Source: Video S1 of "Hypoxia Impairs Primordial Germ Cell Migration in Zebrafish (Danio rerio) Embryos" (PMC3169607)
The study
The authors ask whether low oxygen (hypoxia) affects primordial germ cells (PGCs, the founders of the germ line) in zebrafish embryos, and whether insulin-like growth factor signalling is involved. They compare embryos kept in normal oxygen with hypoxic embryos, or with embryos injected with HIF-1α mRNA to mimic hypoxia during live imaging.

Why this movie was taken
It is the control for the time-lapse comparison. One live embryo, in normal oxygen, was injected at the one-cell stage with GFP-nos1 3′UTR mRNA only. This RNA is stabilised specifically in PGCs, so GFP (green) is used as the PGC marker. Single panel, after an opening title card reading "PGC migration of the control"; the paper describes a lateral view. Images were taken every 5 min on a spinning disk microscope, by the text from the beginning of gastrulation to prim-5 stage (about 24 h post fertilization). No clock or scale bar is visible in the frames supplied; the exact start and end times are not given.

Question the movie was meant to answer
Where are the GFP-marked PGCs, and how do their positions and grouping change, if at all, as a control embryo develops?

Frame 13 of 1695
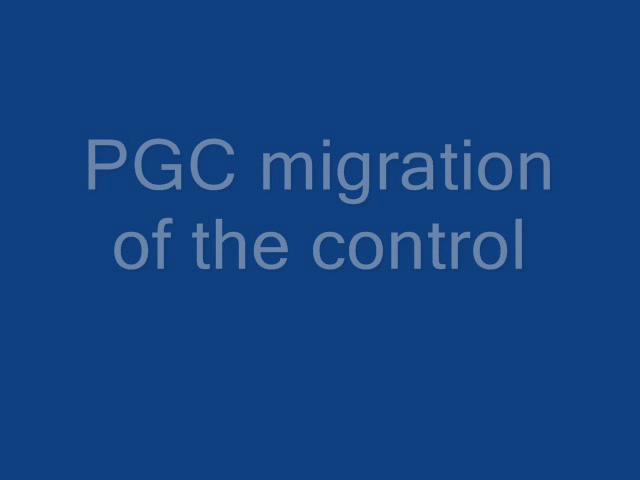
Zebrafish primordial germ cells founded this system before filming starts: in earlier work, cells that inherit maternal germ plasm become PGCs, forming four small groups at variable positions around the early embryo. During gastrulation and somite stages, PGCs normally crawl individually using blebs, steering with the receptor Cxcr4b toward Cxcl12a made by somatic cells, while Cxcr7b in the soma clears excess ligand. The expression domains of Cxcl12a shift as the body forms, drawing the PGCs through intermediate sites until, by about 24 h, they gather in two bilateral groups where the trunk meets the yolk extension, the future gonad region. Tissue movements also carry them.

The reporter relies on RNA stability. In somatic cells miR-430 represses and helps clear nos1 3′UTR transcripts, while Dnd protects them in PGCs, so GFP should begin diffuse and become relatively PGC-specific as somatic protein fades.

This normoxic embryo provides the baseline for asking whether hypoxia, or HIF-1α, disturbs PGC migration, possibly by limiting IGF signalling. The opening frame carries only the title "PGC migration of the control", with no embryo in view, so stage, PGC number and position, and motility cannot yet be judged.

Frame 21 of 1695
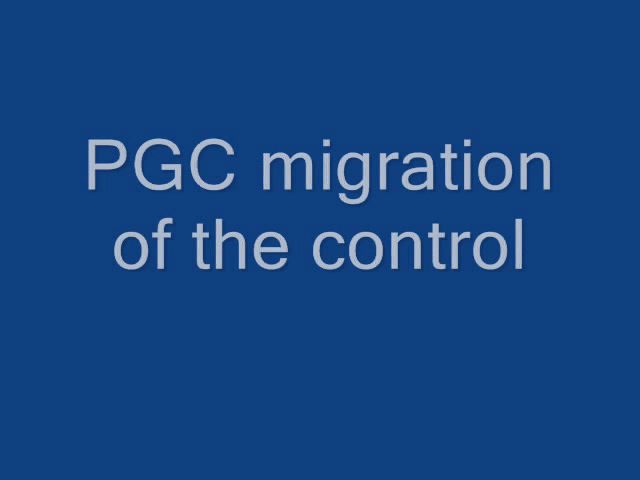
The embryo is still not in view: only the title card fades in, so this interval adds no evidence about PGC number, position, grouping or motility, and no developmental time can be assigned to it. The brightening belongs to the lettering and says nothing about GFP accumulating in germ cells.

When the embryo appears, the first useful check will be how far GFP in the PGCs stands out from the somatic background, since GFP protein made before somatic cells clear the injected RNA can persist into gastrulation. The second will be whether PGCs change position relative to neighbouring tissue or simply ride with it, because gastrulation movements alone can carry cells a long way. With images 5 min apart, individual blebs, which in other work form and retract within a minute or so, would probably be missed, leaving net displacement as the main readout.

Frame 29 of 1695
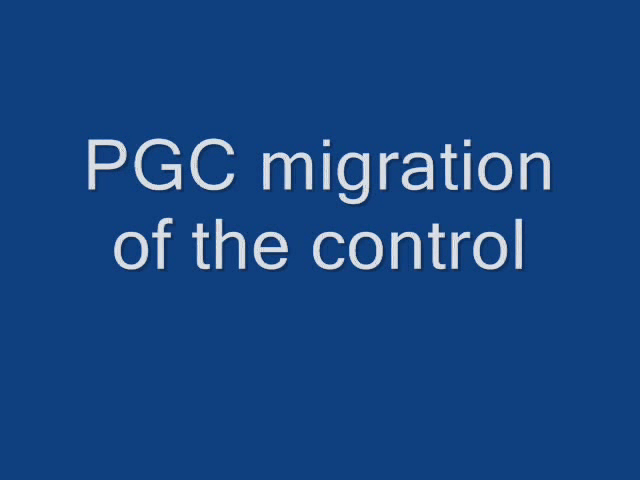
The embryo and its PGCs are still not shown; the title card persists through this interval, so nothing can be said yet about germ cell position, grouping or movement, and the earlier expectations are neither supported nor weakened.

One further point matters for reading the control once it appears. A lateral view looks at one flank of the embryo, whereas PGCs in other work start as four groups around the blastoderm and end up on both sides of the midline. Some PGCs will therefore probably lie on the far side, or behind yolk that scatters their GFP signal. A PGC that appears or disappears may have moved through depth or been turned with the embryo, rather than having divided, died or lost the reporter, so visible cell counts will be a weaker measure than how the visible PGCs move relative to one another and to the body axis.

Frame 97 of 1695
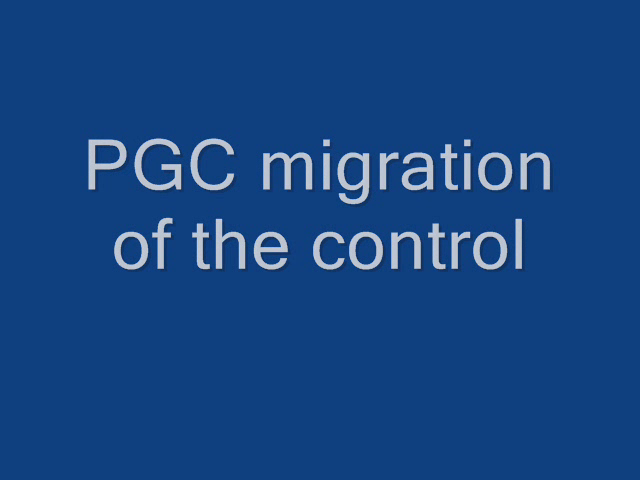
The embryo and its PGCs remain out of view: the title card is only starting to fade, so its dimming says nothing about GFP loss, and this interval adds no evidence about germ cell migration.

What the control should represent is an embryo with little Hif-1α activity. In other work, oxygen lets prolyl hydroxylases mark Hif-1α for VHL-dependent destruction, keeping targets such as the IGF-binding protein gene *igfbp1* low and leaving IGF free to signal. Whether PGCs need that signal is the question here, and this movie alone cannot answer it.

Frame number is also a poor guide to PGC speed. Gastrulation onset to prim-5 takes roughly 18–19 h, or about 220 images at 5 min, far fewer than 1695 frames, so each image is probably repeated several times. PGCs that seem still between neighbouring frames may simply be the same image.

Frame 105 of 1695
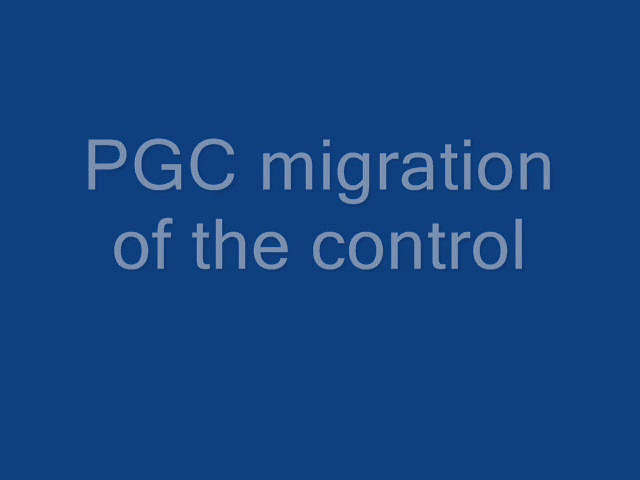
The embryo and its PGCs are still not in view; only the title card fades further, so this interval says nothing about germ cell position, grouping or GFP level, and the earlier expectations stand untested.

Once the embryo appears, its shape will be the best guide to stage. In zebrafish generally, the blastoderm margin spreading over the yolk marks gastrulation, somites and tail outgrowth mark segmentation, and a straightening trunk with a yolk extension marks the approach to prim-5. PGC positions should be judged against those landmarks, because the gonad region takes shape during the same hours and a PGC's target is not a fixed point.

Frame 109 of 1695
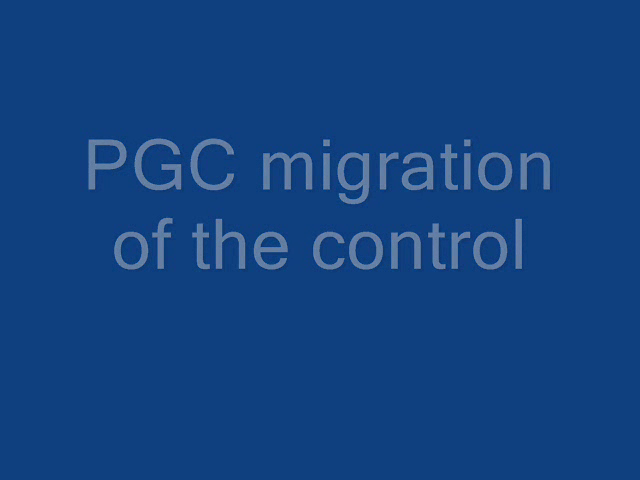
The embryo and its PGCs are still out of view while the title card continues to fade, so this interval gives no evidence about germ cell position, grouping or GFP level, and no developmental time can be read from it.

One point will matter for judging grouping once the PGCs appear. In other work, zebrafish PGCs cluster mainly because separate cells converge on the same Cxcl12a-expressing tissue, not because they travel as one bound sheet. Tighter grouping in this control would therefore fit shared guidance, but narrowing of the surrounding tissue during convergence could also draw PGCs together passively. PGCs that change neighbours as they gather would favour active migration, whereas a group that keeps its arrangement while the body axis narrows would be harder to tell from passive transport.

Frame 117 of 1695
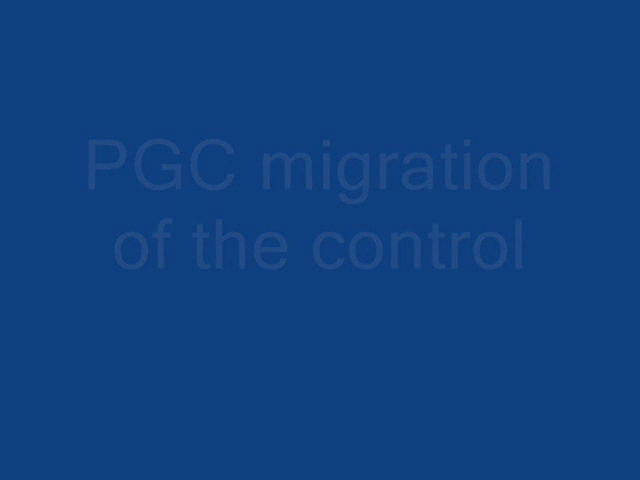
The embryo and its PGCs have still not appeared; the title lettering has almost faded away, so this interval says nothing about germ cell position, grouping, motility or GFP level.

One expectation can be set for when they do. In other work, zebrafish PGCs become motile shortly before gastrulation and then alternate directed runs with pauses, during which they lose polarity and bleb in many directions before choosing a new heading. If filming starts at the onset of gastrulation, these PGCs should already be able to migrate. Published run speeds are in the range of a few micrometres per minute at most, so a PGC would probably shift by no more than about its own diameter between 5-min images. Individual cells should therefore be traceable where they are sparse, but neighbours could be confused once they gather. A PGC that halts briefly may simply be reorienting, and need not have reached its target.

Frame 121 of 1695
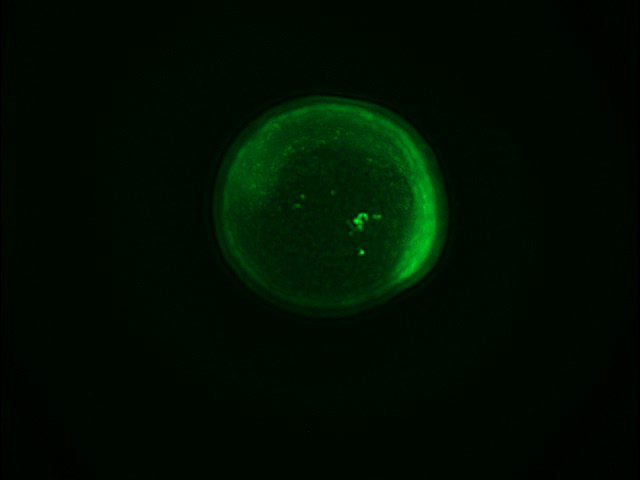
The control embryo is now in view, and its PGCs already stand out from the soma as a compact group of several GFP-rich cells over the yolk. A touching pair of PGCs lies just beside the group toward the thick tissue band, and another PGC sits apart from it. Three fainter spots on the other side of the yolk may be more PGCs, perhaps deeper or out of focus, so counting is unsafe. This fits Dnd-protected reporter RNA in PGCs, while the diffuse GFP in the thick tissue is probably persisting somatic protein made before miR-430 cleared the transcript.

The thickened band curving around the yolk looks more like a forming body axis, around the end of gastrulation, than a cap-like early gastrula. Its bright, thick end with a slight bulge is probably the head and the fainter thickening at its other end the tail region, though neither has a defining landmark yet. If so, my assumption of filming from gastrulation onset may be wrong, and some PGC clustering happened earlier. One view cannot show whether PGCs crawled there or were carried.

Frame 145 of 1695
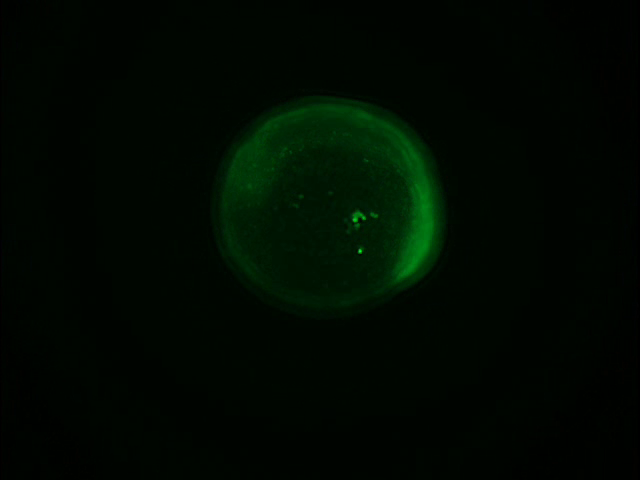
The PGCs are probably reshuffling within their group while keeping their place in the embryo. The clustered cells change outline and spacing, opening a darker gap in the middle, and the neighbouring PGCs on the axis side change their arrangement slightly. The separate PGC and the fainter spots keep nearly the same positions relative to the body, apart from a slight shift shared with the whole embryo. Uneven rearrangement like this would fit individually motile PGCs that stay near a shared cue rather than a rigid clump, though a small change in focal depth could also alter the group's appearance.

This change comes in a single step after a long stretch of the same image, which supports the idea that images are repeated, so the earlier stillness does not show paused cells.

GFP dims in soma and PGCs together, too abruptly for protein turnover; illumination or bleaching is likelier. The axis shows no clear advance in stage.

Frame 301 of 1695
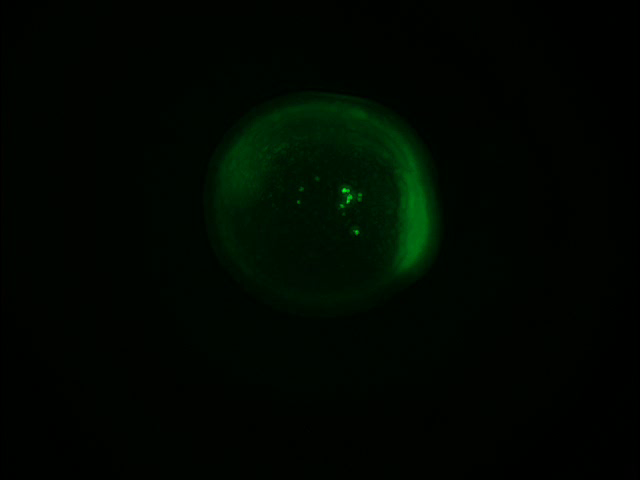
The main group of PGCs now shifts toward the middle stretch of the axis, away from its thick, probably head, end, and changes its internal arrangement on the way. This goes beyond the earlier reshuffling in place. The group covers about four PGC diameters in small steps, well beyond the slight drift of the embryo's outline. The separate PGC travels much the same way without joining the group, so axis extension or a roll of the embryo probably supplies part of the motion.

Individual movement shows better between neighbours. The two axis-side PGCs turn from side by side to stacked along the axis and draw nearer the group, whose cells become more strung out along it. Among the fainter PGCs, the one nearest the axis moves about as far as the main group and keeps its distance from it, while the other two hardly leave their place in the embryo, so the main group approaches them. Such unequal paths suit motile PGCs sharing a local attractant, presumably Cxcl12a, although local tissue shear could contribute, and a roll alone could do this if the two laggards lay at another depth.

The GFP signal rises and falls across the whole embryo in abrupt steps, again suggesting illumination rather than protein turnover.

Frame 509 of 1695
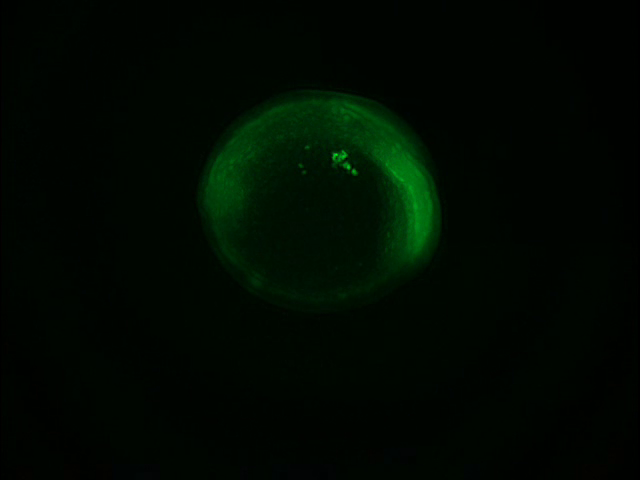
The previously separate PGC catches up with the main group and now sits at its trailing end, while the axis-side PGCs are drawn in, so the strung-out cells become a more compact cluster. All visible PGCs move dorsally, toward the inner curve of the trunk: the separate one by about nine PGC diameters, the main group by about six and the fainter ones by four or five. Most of this is therefore shared, and points to convergence of the soma or a roll of the embryo carrying every PGC.

The catching up comes late. The separate PGC keeps a nearly constant gap of three to four cell diameters behind its nearest neighbour for most of the interval, then closes it over the last few images. Those images are also the ones in which the body axis broadens and shows clearer lengthwise tissue boundaries, so the embryo probably turns or comes into better focus then. Foreshortening from such a turn is too small to close most of the gap, so active migration toward a shared site, probably rich in Cxcl12a, remains likely, with local convergence the serious alternative.

The fainter PGCs move the same way and remain separate, which argues against their lying on the far side during a simple roll, since far-side cells should go the opposite way.

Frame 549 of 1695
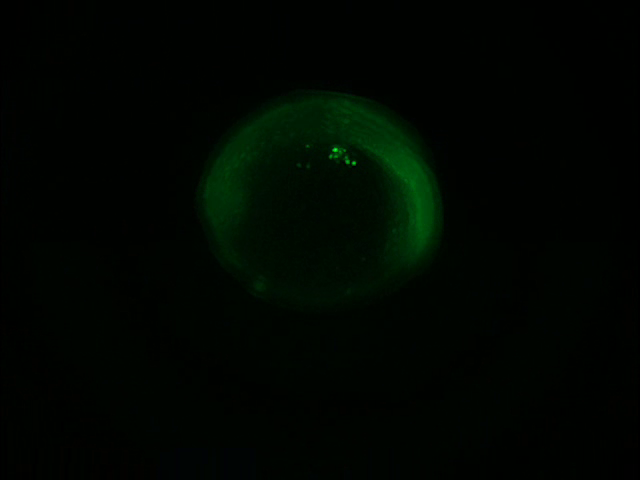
The PGCs keep moving toward the trunk as a loose group while changing local arrangement, probably each responding to the same cue. The main group and the two trailing PGCs, including the former straggler, shift dorsally by similar amounts, about one cell diameter, so the distance between them hardly changes. The trailing two turn from a slanting line behind the group to nearly side by side. Meanwhile, the clustered PGCs become easier to tell apart, with darker gaps between them, so their compaction was not a lasting merger. Better focus or rounding up could also sharpen their outlines.

The fainter PGCs rearrange too: one moves about a cell diameter to lie side by side with a companion that stays put, and the third barely moves. Such different paths over short distances are hard to explain by rolling or uniform tissue flow, and favour active migration, although local shear remains possible.

The late GFP drop affects soma and PGCs alike, again suggesting illumination. The trunk shows no clear advance in stage.

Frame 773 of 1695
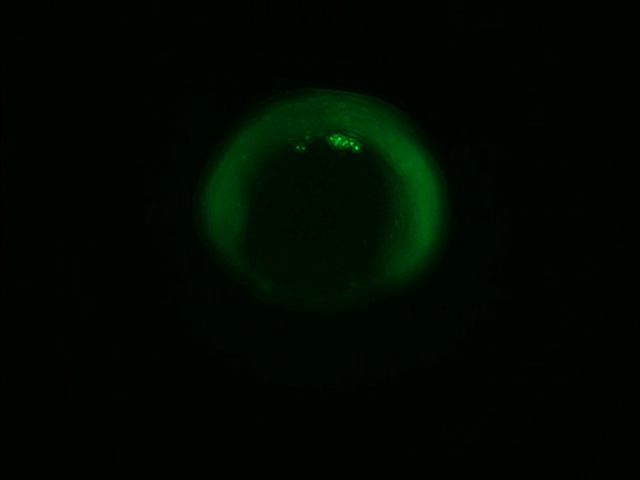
The PGCs settle along the inner edge of the trunk, probably through a mix of active migration and tissue convergence toward the axis. Both sets shift steadily toward the axis, with little net movement along it. The two trailing PGCs move farther than the main group, so the ragged cluster becomes a narrow row along the trunk-yolk border. The fainter pair moves more than its third companion and closes on it, yet that set stays separate. Slowing along the axis would fit PGCs reaching the level of an intermediate Cxcl12a-rich site.

Because both sets flatten the same way, this is weaker evidence for individual steering than the previous reshuffling. Convergence would lift PGCs on either flank, whereas a simple roll would lift only near-side cells. A roll remains plausible, since the axis now rims the yolk more evenly, as in a truer lateral view. The trunk band also looks more continuous, consistent with early segmentation, though no somites are resolved.

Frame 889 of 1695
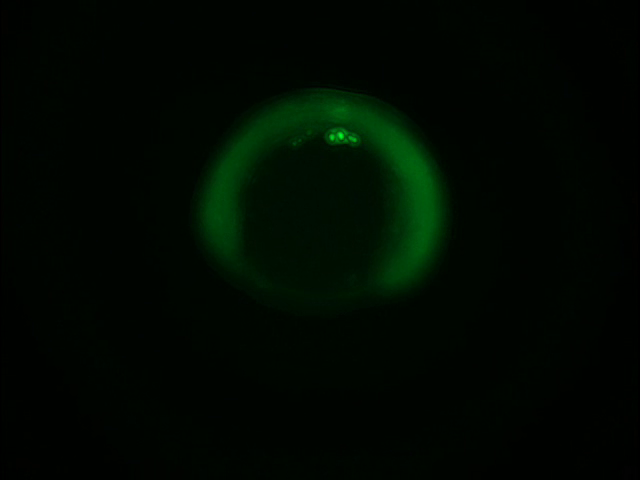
The PGCs hold their level along the trunk and move only slightly closer to the axis, as expected if they have reached an intermediate site and are now mostly following the tissue around them. Both sets shift toward the axis gradually by a similar small amount while the embryo's outline hardly moves, so convergence or a slight roll explains this better than individual steering.

Some local rearrangement remains. The three fainter PGCs change from a pair with an offset companion to a loose line along the trunk-yolk border, still apart from the main group. The main group keeps its length but shows fewer, larger bright bodies ringed by halos; these are probably defocused neighbours overlapping rather than PGCs that fused or were lost. The fainter set dims while the main group stays bright, which suggests a change in depth rather than GFP loss.

The thick end of the axis, probably the head, becomes blunter and better defined, and both ends of the axis reach slightly farther around the yolk, as an elongating body should. Still no somites are resolved to confirm the stage.

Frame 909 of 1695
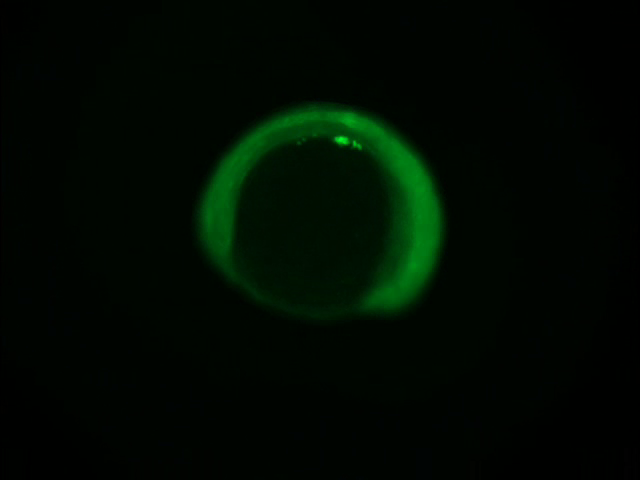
The PGCs keep their places along the trunk-yolk border, with no clear migration in this interval. The image stays the same, then changes in one step as the whole embryo sharpens, brightens and shifts slightly. Soma and PGCs change together, so refocusing and illumination explain this better than a burst of GFP synthesis.

With the halos gone, the main group appears as a bright clump plus smaller PGCs just beside it toward the thick end of the axis. This supports the earlier reading that the large haloed bodies were defocused PGCs rather than fused cells. The three fainter PGCs persist as a separate line, so their dimming was probably optical. How far any PGC moved toward the axis is unclear, because blur had widened the trunk.

The axis now has a crisp border and a blunt thick end projecting beyond the yolk, which fits a head better than the tapering opposite end does, though no eye is resolved. A hazy bright patch also shows deeper in the trunk, dorsal to the PGC clump; it could be PGCs on the opposite flank seen through tissue, but its cells are not resolved.

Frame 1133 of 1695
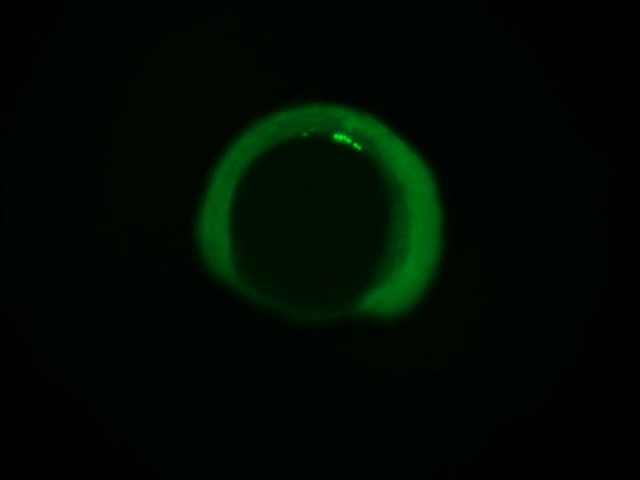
The main group of PGCs appears to have reached an intermediate site and now rearranges locally rather than migrating along the body. It holds its level on the trunk while the bright clump loosens into distinct cells, which line up with the smaller PGCs beside it in a slanting row along the trunk-yolk border, still with a small gap between the two parts. Small neighbour changes around a stable position fit motile PGCs held by local Cxcl12a.

The fainter PGCs move more. The two cells farthest from the main group rise gradually toward the axis and edge slightly toward it, while their companion nearer the group shifts less. This unequal movement argues against a purely shared drift, although local convergence could still contribute. The two outer PGCs draw together until they touch and then look like a single spot, so overlap explains the lower count better than loss of a cell.

The thinner, probably tail, end of the axis reaches slightly farther around the yolk, compatible with extension, but no somites or eye are resolved to settle the stage.

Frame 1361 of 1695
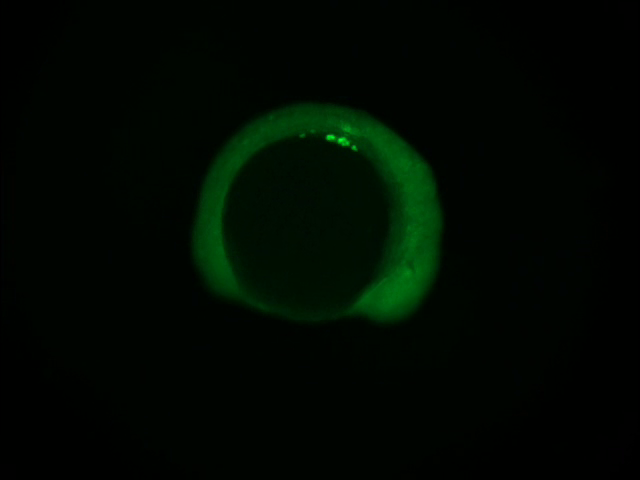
The PGCs keep exchanging neighbours while making a small net shift toward the thinner, probably tail, end of the axis. The gap separating the clump from the cells nearest the thick end closes first; later a gap opens on the opposite side as a leading PGC (or tight pair) stands apart. The later gap is clearest after the focus sharpens, but the change in order suggests individual motility near a shared cue, presumably Cxcl12a. The fainter PGCs shift less and remain separate. Because the thin end also extends outward slightly, axis elongation probably carries some of this motion.

The thick end now shows an internal crease and the thin end a blunt bulge, which fit a developing head and a tailbud. The slight shift of the PGCs is therefore posterior, as in other work on segmentation-stage zebrafish. The hazy patch deeper in the trunk drifts the same way as the row and stays just dorsal to it, which makes PGCs on the opposite flank a reasonable guess, although no single cell is resolved in it.

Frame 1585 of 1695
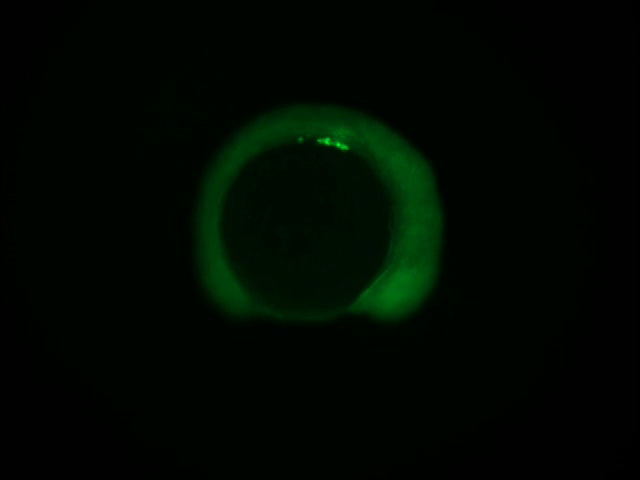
The main group of PGCs closes its internal gaps and moves about one cell diameter toward the tail along the trunk-yolk border, keeping roughly the same overall length. The gap behind the leading cells closes, a PGC then pushes out ahead at the tail-facing tip, and the cell nearest the head, separate for much of the interval, rejoins as the row evens out. The nearest fainter PGC barely moves along the axis, so the distance between the two sets shrinks mainly because the main group approaches. That difference favours active migration toward a shared Cxcl12a-rich site, although uneven stretching of the trunk could add to it, since the hazy patch deeper in the trunk drifts tailward too. The faintest companion is no longer distinct, perhaps because of depth or blur.

The tailbud grows farther around the yolk toward the head and becomes rounder, supporting this polarity. The yolk is still round, with no free tail or yolk extension, so the embryo looks like an early-to-mid segmentation stage, well short of prim-5. These PGCs have therefore probably not yet reached their final gonad site.

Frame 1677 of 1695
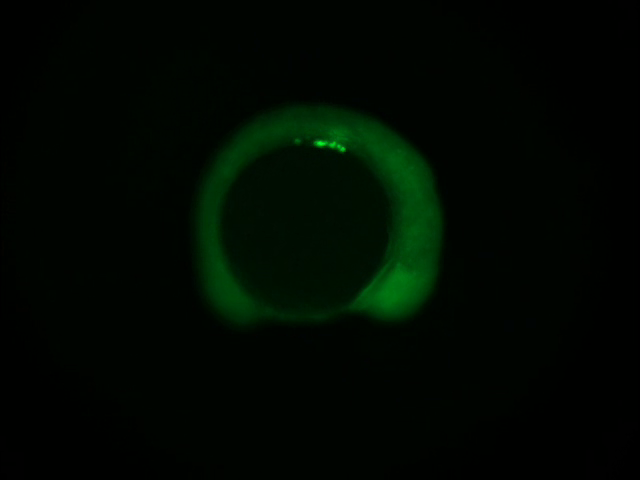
The PGCs are now mostly holding formation beside the trunk. The main row and the nearest fainter PGC both shift about half a cell diameter toward the tail, while the gap between them stays nearly the same. The hazy patch deeper in the trunk drifts slightly the same way. Such matched motion at several places and depths fits carriage by the elongating trunk better than the earlier unequal approach did, although some slow crawling is still possible. Within the row, the PGCs nearest the head separate into distinct beads while those nearest the tail stay tightly packed, suggesting only local adjustment.

The tailbud rounds slightly further, and the head shows a sharper internal boundary, perhaps a developing eye or brain region. With no free tail or yolk extension this close to the movie's end, the clip seems to stop well before prim-5. The control therefore shows PGCs assembling into a coherent row, with a small outlier, probably at an intermediate site; final arrival at the gonad region is not shown.

